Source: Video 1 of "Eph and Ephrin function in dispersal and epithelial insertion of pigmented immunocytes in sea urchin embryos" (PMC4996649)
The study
The authors work with embryos of the purple sea urchin Strongylocentrotus purpuratus. They film pigmented immunocytes, cells that arise in the vegetal mesoderm, and test what the embryo's single Eph receptor and single Ephrin ligand do in their development.

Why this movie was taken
It is part of the basic description of immunocyte behaviour, before any Eph or Ephrin perturbation. One live embryo, about 40 h old, was injected with the reporter DGP:GFP. Green is GFP, expressed in pigmented immunocyte precursors; the grey is apparently a transmitted-light image (not stated). Single panel. Arrows added by the authors point to cells of interest. The paper's live imaging was done on a Zeiss LSM 700 confocal at about 16 °C, with embryos held under a coverslip. The sequence lasts 90 min in 180 frames, so about 30 s per frame if evenly spaced. No clock or scale bar is visible in the first and last frames, and the embryo's orientation is not stated.

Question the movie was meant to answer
How do the GFP-labelled cells behave over this period, in shape, position and contact with their surroundings?

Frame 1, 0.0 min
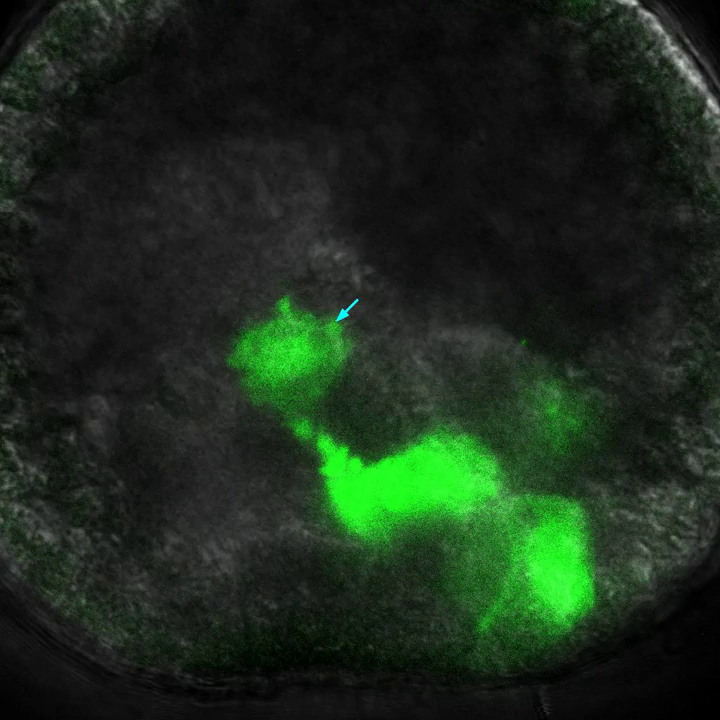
Pigmented immunocytes are mesodermal cells of the sea urchin larva, with a role in its innate immune defence. Other work shows that their precursors are specified in the vegetal mesoderm by Delta-Notch signalling and the transcription factor Gcm, enter the blastocoel and come to lie in the ectoderm (PMC7455242). In this species echinochrome pigment already accumulates in the precursors during gastrulation, so pigment-making is not confined to inserted cells. Eph and Ephrin are membrane-bound, so they signal where cells touch. The movie sets the unperturbed baseline: how precursors extend, move and make contact.

At about 40 h, the embryo has an ectodermal wall around its interior, and DGP:GFP marks a few precursors at very different levels, probably because injected reporters are inherited mosaically. The arrowed cell is rounded and lies well inside the wall. It carries short projections, one at the arrow, which suggests active protrusion, probably actin-driven. A beaded strand joins it to a much brighter, elongated neighbour; this could be a process from either cell, a contact between them or a retracting tail. Another bright cell lies close to the ectoderm, with a thin process nearby, but insertion cannot be judged in this single view. A fainter patch is probably a cell out of focus or expressing weakly. One frame shows no motion, so whether these cells are migrating or only probing remains open.

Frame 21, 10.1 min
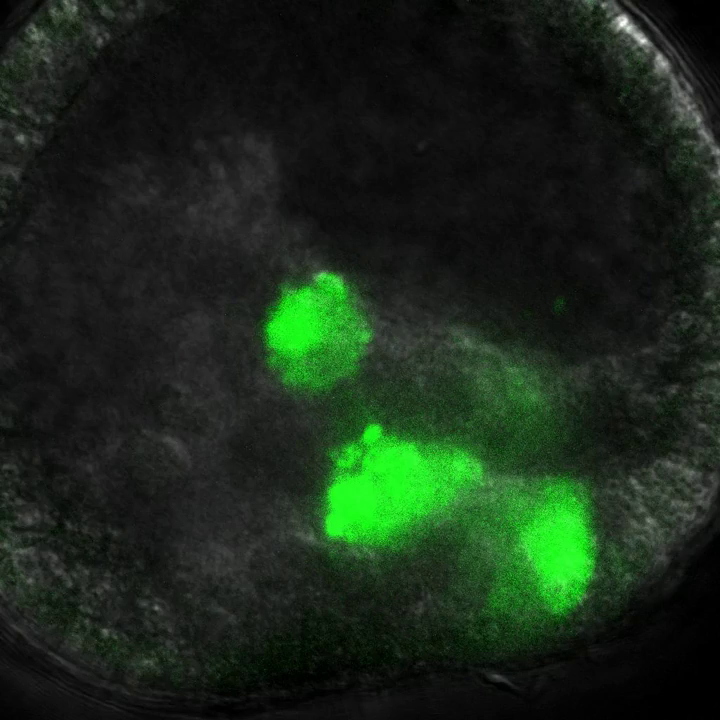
The precursors are remodelling their surfaces within minutes, and the link between two of them is lost. The beaded strand has left the rounded cell by 1.5 min, and what remains draws back into the bright neighbour as a stub, then a cluster of knobs. This makes it most likely a process of the neighbour, perhaps a retracting tail or a broken contact, though part of it could have left the focal plane.

The neighbour then shortens from an elongated to a wedge-like shape. It puts out a small point at its opposite lower corner at about 6.5 min, which the cell body fills by 8.5 min, while the knobs keep changing. Such rounded knobs could be blebs, driven by cortical contraction, or blunt actin-based protrusions; GFP alone cannot distinguish them.

The rounded cell loses its first projections, forms new short ones and shifts modestly away from the neighbour. Its brighter GFP is probably a focus change. The cell near the ectoderm stays put, its thin process no longer visible.

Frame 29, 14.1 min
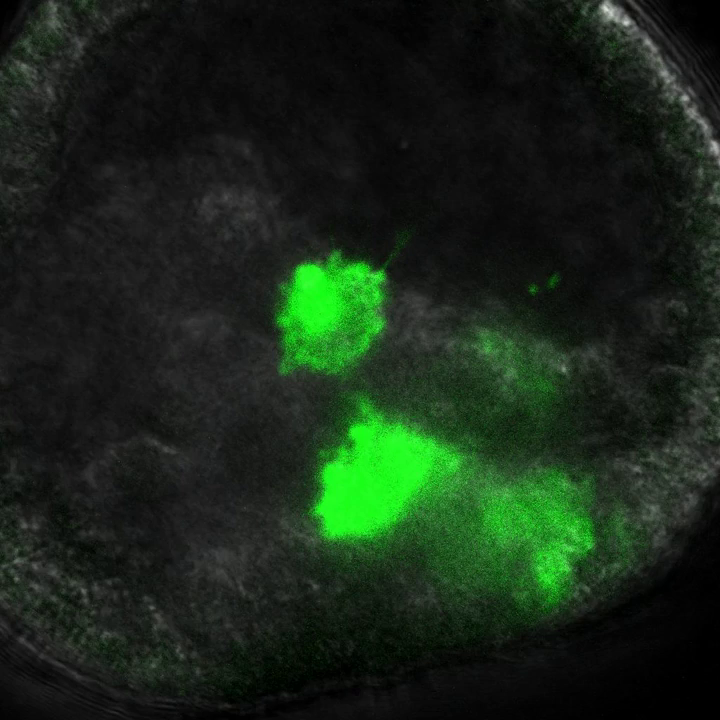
The rounded precursor switches from a mostly smooth, knobby outline to a spiky one, as if it is now probing its surroundings. Small points stand out along one margin by 12.1 min, and half a minute later the first hair-thin processes reach from it into the open cavity. Up to three are visible at 13.6 min; by 14.1 min one, pointing away from the bright neighbour, is the clearest. Their thinness suggests filopodia, probably built on bundled actin. The cell body has shifted only slightly, so this is more exploration than clear migration.

The neighbour keeps cycling its protrusions: a knob at its lower corner grows until 13.6 min and is gone by 14.1 min, while a fainter, broader projection rises toward the rounded cell without visibly reaching it. Its opposite, tapered end shortens.

The precursor near the ectoderm, stable earlier, dims and becomes broad and patchy from about 12 min. Because the other cells stay bright, bleaching is unlikely; it is probably flattening or moving out of the focal plane. Two small GFP spots persist near the faint patch, possibly parts of a thin process.

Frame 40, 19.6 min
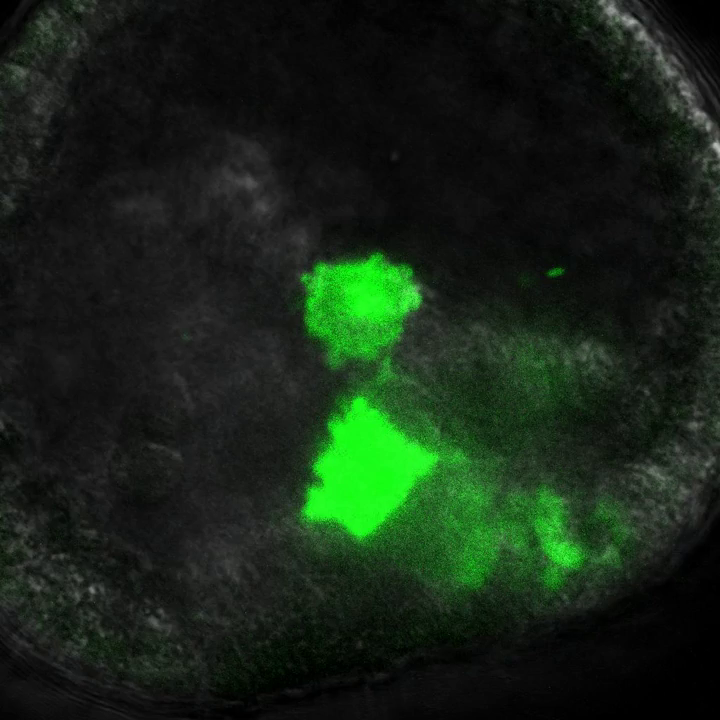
The two central precursors briefly meet again and part, so contact between them appears transient and repeatable. The neighbour's upper projection firms into a bright, narrow point that reaches the rounded cell's lower edge by about 17 min. A faint bridge spans the gap at 17.6 min and has largely gone a minute later. The rounded cell then shows a thin, crooked process on that side at 19.6 min. Such touches could permit Eph-Ephrin signalling, but overlap in one optical plane does not prove membrane contact.

The rounded cell's filopodium into the cavity lasts about four minutes, shortens and disappears, while its bright, probably thicker centre moves away from one edge and the whole cell shifts modestly sideways. The neighbour becomes angular, with straight margins between pointed corners, suggesting cortical tension between anchored points.

Near the ectoderm, the broad GFP patch resolves into narrow, separate patches, probably lobes of one or more cells crossing the focal plane. The two small spots give way to one compact body, which weakens my process interpretation.

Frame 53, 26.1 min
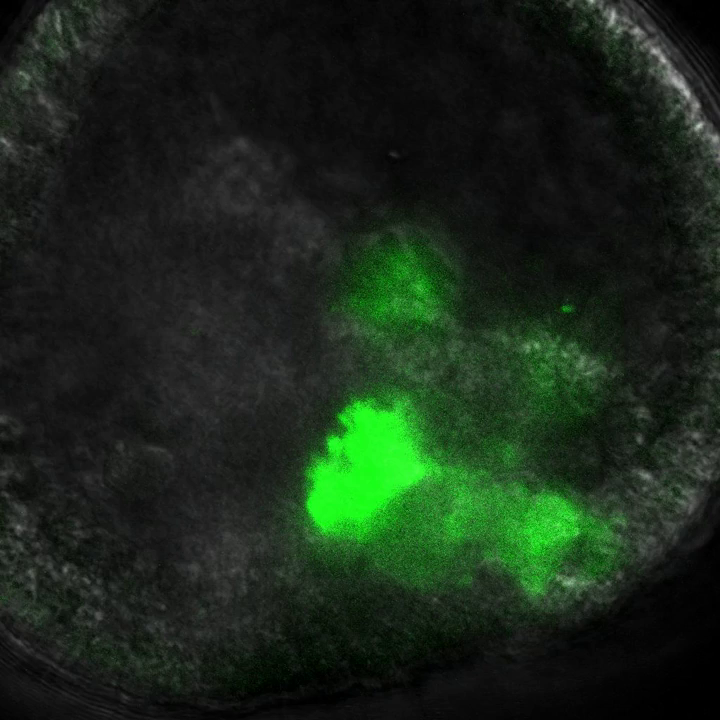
The two central precursors reach toward each other again, then separate, which strengthens the case for brief, repeated probing. From 20.6 min the neighbour extends knobs from its upper corner. By 21.6 min these form a forked projection, while the rounded cell tapers to meet it, leaving little or no gap. The taper could reflect adhesion and pulling or simply protrusion from both sides; membrane contact remains unproven. By 23.1 min the gap has reopened and the rounded cell is compact and knobby again.

The rounded cell then shifts away from the neighbour and fades, breaking into bright points before blurring. It is probably leaving the focal plane, with the points being surface knobs caught near its edge; a slight embryo tilt or focus drift could contribute. The neighbour keeps its position, but its upper end broadens into several lobes and its lower corners round off.

Near the ectoderm, the narrow GFP patch widens into a broad, fainter body. That fits either spreading or a different level of the same cell, and does not show insertion.

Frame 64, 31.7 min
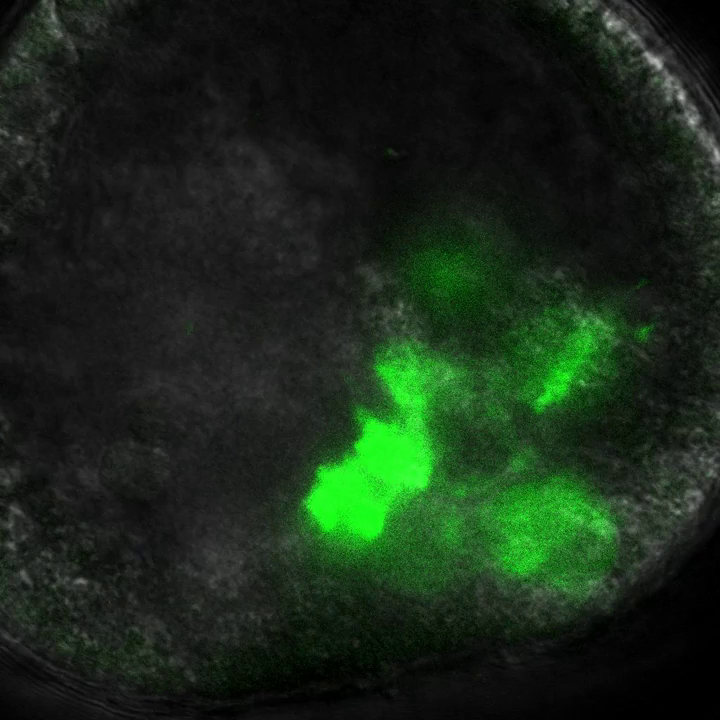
The bright neighbour builds one large protrusion after many small ones, turning from a compact wedge into an elongated, waisted cell. A faint strand leaves its upper corner at about 27 min and lengthens over the next minute. A bright knob appears along this path by 30.7 min, and by 31.7 min a thick neck carries a broad, lobed head. Probably a thin leading process is being filled by cytoplasm, though part of it may be rising into focus. The opposite end stays in place, so this is extension without clear migration.

The rounded cell, by contrast, is travelling. Its blurred body moves roughly another half cell diameter into the cavity while the ectoderm hardly shifts, which puts it close to two diameters from its starting point. The neighbour's head does not visibly reach it, so there is no new sign of contact.

The faint patch sharpens into a narrow GFP-rich body by 31.7 min, supporting the earlier idea of an out-of-focus cell. Near the ectoderm, the precursor loses a narrow foot seen around 28 min and becomes broadly rounded. Several cells change level together, so a slight embryo tilt could contribute.

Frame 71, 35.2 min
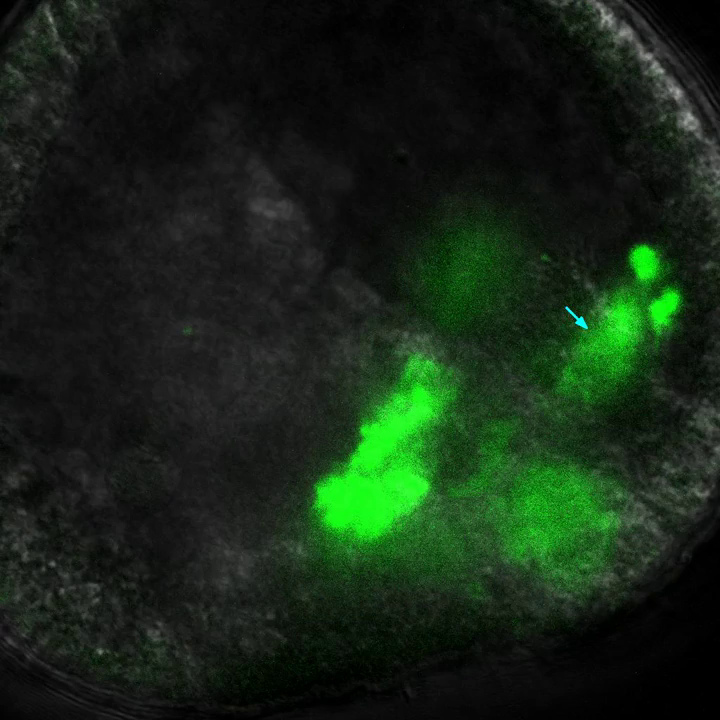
The fainter precursor now extends toward the ectoderm, with cytoplasm apparently filling the tips of thin processes. At 32.2 min a faint streak runs from its body to one of two small GFP points on its ectodermal side. Those points thicken from about 33 min and by 35.2 min are bright, rounded lobes near the ectodermal wall. The connection of the second lobe is not visible, so it could belong to another cell. This revives my earlier reading of such small spots as parts of processes.

The narrow rear foot is last seen at 34.2 min and the body, now arrowed, shifts modestly toward the lobes, as expected if the cell is pulling itself forward. A changing focal level could contribute, and insertion is not shown.

The bright neighbour sends a side arm toward this cell at 32.2 min but withdraws it within about a minute, without clear contact. Its waist then fills into a thick column while its base stays in place, so it still extends without migrating.

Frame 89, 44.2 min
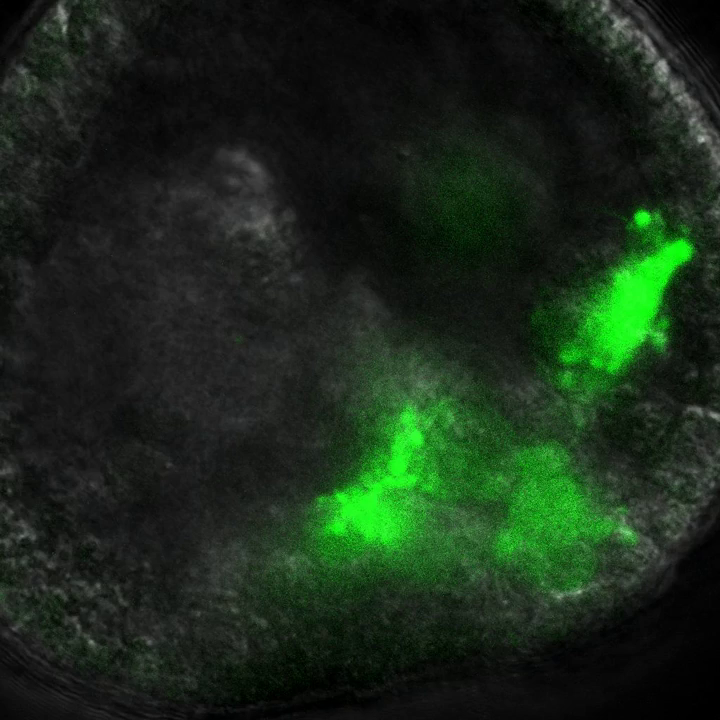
The fainter precursor consolidates its reach toward the ectoderm, its separate-looking parts joining into one elongated cell. By 38.2 min the leading lobe is continuous with the body and extends a tip, with fine threads ahead of it, toward the ectodermal wall. By 41.2 min the cell is a slender column, forked at the front. From 42.7 min the body behind is broad and bright, with small knobs at its rear. This fits an established leading arm with the body following, probably through actin-driven protrusion and rear contraction, although rising into focus probably explains much of the brightening. The second lobe comes to lie along the cell's flank, so it probably belongs to this cell. Attachment or insertion is not resolved.

The first rounded precursor is still migrating below or above the focal plane. Its soft GFP halo crosses the open cavity by about three-quarters of a cell diameter, mostly between 35 and 40 min, and by 44.2 min it is about 2.4 diameters from its starting point.

The bright neighbour's thick column thins to a beaded stalk after a brief side arm at 42.7 min, while its base stays put, so its large extension was also exploratory. The precursor near the ectoderm grows a small knob on its ectodermal side.

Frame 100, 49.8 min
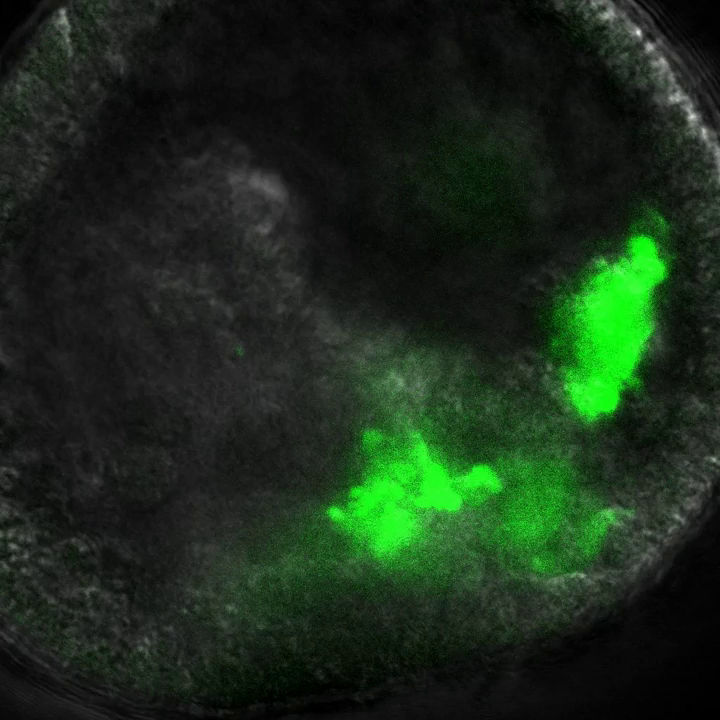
The bright neighbour swaps one protrusion for another, turning its outgrowth through a wide angle without moving its base far. Its beaded stalk thins by 45.3 min, then fades and shortens as a separate-looking lobe appears on the flank facing the precursor near the ectoderm at 46.3 min. The lobe joins the body within a minute, and a small bead ahead of it at 47.8 min enlarges and becomes the tip of a thick arm by 49.8 min. Protrusive activity has probably shifted to a new site, with cytoplasm filling a process first seen only in part. The arm nears the blurred edge of that precursor, but contact is unproven.

The precursor that had reached toward the ectoderm stops advancing. Its front tip draws back from the wall while its rear knobs extend and, by 48.8 min, fill into a broad lobe pointing inward. This weakens my earlier picture of a body following a leading arm: its reach looks reversible, not a step to insertion.

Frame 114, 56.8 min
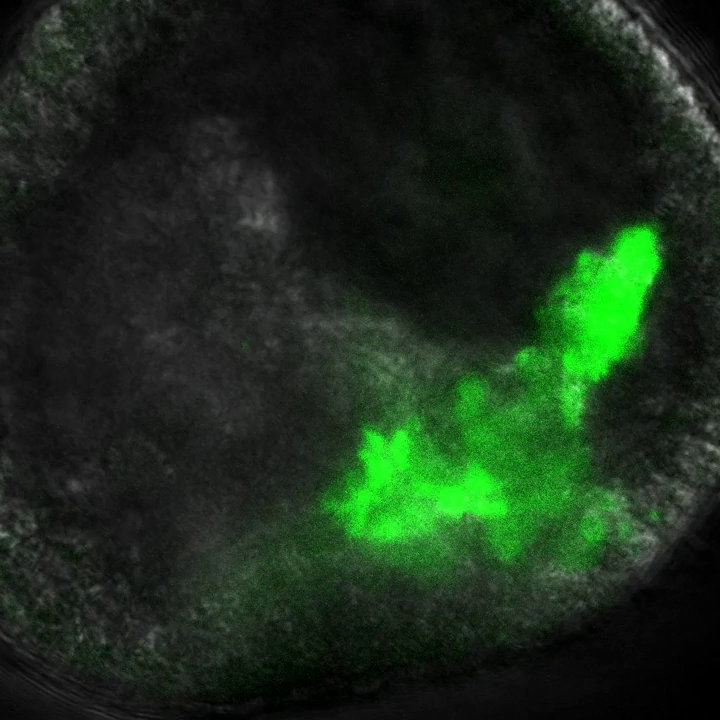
The precursors' processes converge on the space between them, where out-of-focus GFP now fills what was a mostly dark gap. The bright neighbour's arm thins to a fine point by 52.3 min, then refills along the same path and is thick and blunt by 56.8 min. Reusing a site suggests locally sustained protrusion, probably actin-driven. At its upper corner, a bead that looks separate at 53.3 min soon joins a two-pronged projection.

The precursor nearer the ectoderm narrows its inward lobe from about 54 min; by 55.8 min this end has split, and by 56.8 min a thin foot and a small bead remain while its bright body has shortened. This could be rear retraction or renewed inward probing; its front stays close to the wall without visible insertion.

The haze probably belongs to the blurred precursor beside the ectoderm, spreading or shifting below focus. A faint rounded knob at its inner margin, present from 53.3 min, fits a process of that cell. The three now overlap in projection, but contact remains unproven.

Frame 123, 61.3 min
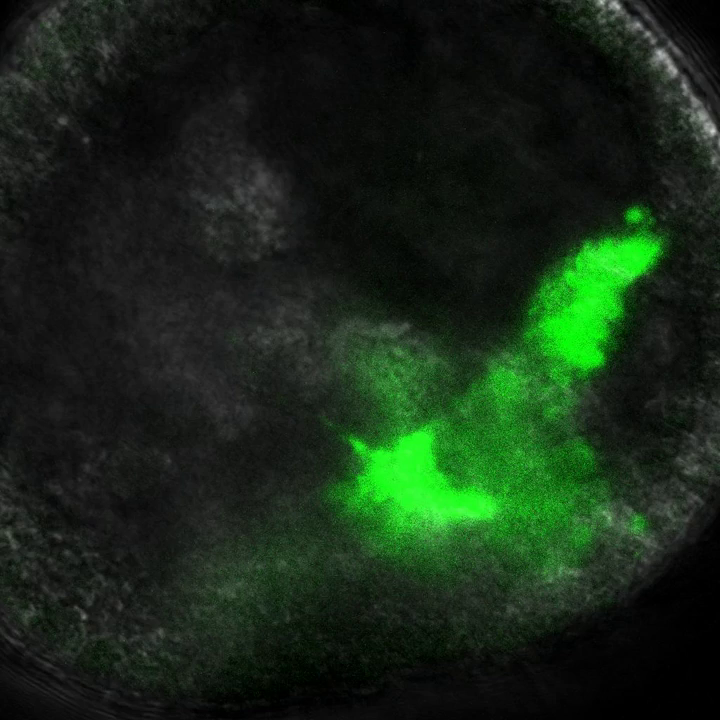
The bright neighbour redirects its probing again while keeping its base and its arm toward the other precursors. Its two-pronged upper end becomes one thick projection by 58.3 min, then narrows to a small knob by 60.3 min and shortens into a broad corner by 61.3 min. A sharp spike now points from the opposite shoulder into the cavity, with a faint thread beyond it. This is probably a filopodium, unlike the blunt lobes, so the cell can apparently form both types of protrusion at different sites.

The precursor nearer the ectoderm loses its thin inward foot, which favours rear retraction over renewed inward probing. A small bead appears ahead of its front by about 59 min and persists, probably the tip of a thin process whose stalk is unresolved. The body gains little ground and does not visibly insert.

The blurred precursor's inner margin bulges with rounded knobs that shift toward this cell's rear. This supports active protrusion there, although changing focus may contribute; contact remains unproven.

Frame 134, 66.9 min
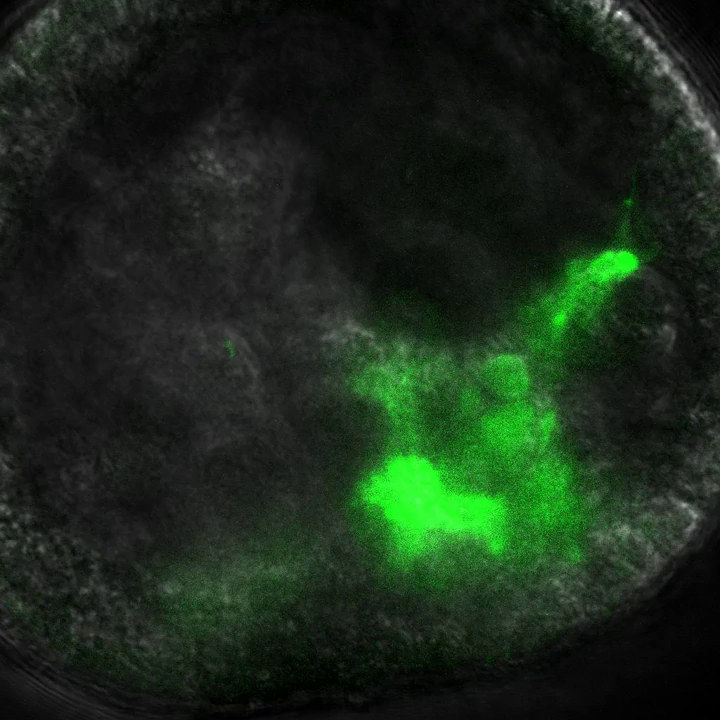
A smooth, round protrusion swells in the gap between the blurred precursor beside the ectoderm and the precursor nearer the wall. A small knob at 64.4 min becomes a sphere within about a minute and persists. Its shape and rapid growth favour a bleb, probably cytoplasm pushed out by cortical contraction, although some of the enlargement may be rising into focus. It lies against both cells, so either could be its source.

The precursor nearer the wall becomes patchy, then narrow, with GFP strongest at its front. Its front draws back slightly by 66.9 min, leaving a fine, beaded thread running along the wall and a shorter one toward it. These could be filopodia or retraction fibres; they support thin processes at this front, not insertion. Background tissue changes too, so a focal shift probably explains some of the dimming.

The bright neighbour loses its spike, and its arm briefly encloses a dim hollow at 64.4 min, which opens as the arm forks bluntly by 65.9 min. On its far side, next to the ectoderm away from the other cells, a broad, blurred GFP patch strengthens. It is probably another labelled precursor out of focus, though it could include out-of-focus light from the neighbour.

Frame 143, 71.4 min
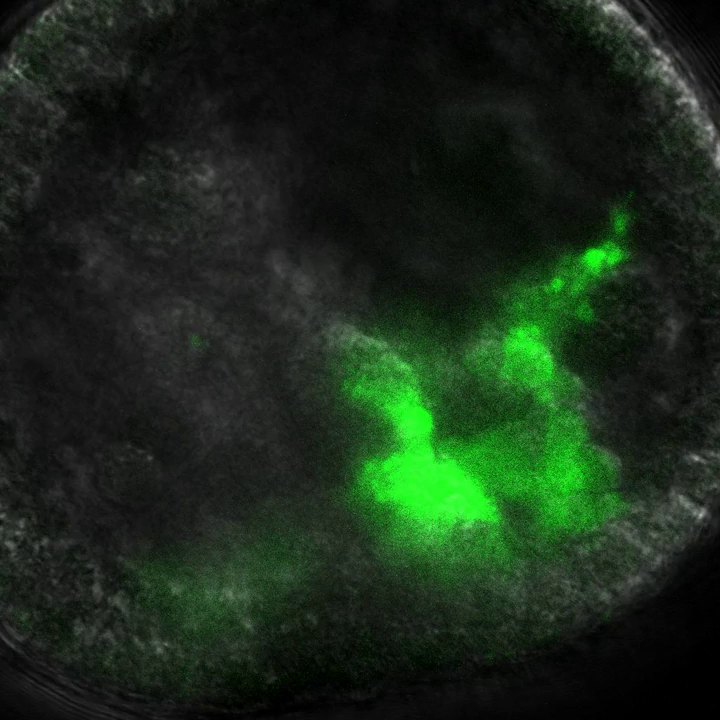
The bright neighbour rebuilds, or brings back into view, an outgrowth on its upper side while its base stays put. A faint column there brightens by 68.4 min and forms a wedge-shaped head on a thin neck by 69.4 min. By 71.4 min a thick bridge joins the body to a dimmer, broad lobe. This probably reuses the earlier outgrowth path. The lobe could instead be a separate, weakly labelled cell; it is unlikely to be the lost rounded precursor, whose halo was last seen about two cell diameters away in the open cavity.

The sphere in the gap is joined by a second rounded lobe by 69.4 min; the lobe nearer the wall brightens as the first fades, and a wide gap opens beside the bright neighbour. In other cells, blebs expand for about 10-30 s and retract over 1-2 min (PMC4632591), so lobes that last minutes fit a simple bleb less well.

The precursor nearest the wall dims, then its front reappears as bright beads with a short, thicker process along the wall. This suggests renewed protrusion, although focus also shifts; insertion is still not visible. The blurred patch on the neighbour's far side gains a forked end toward the ectoderm, as expected of a cell with its own processes.

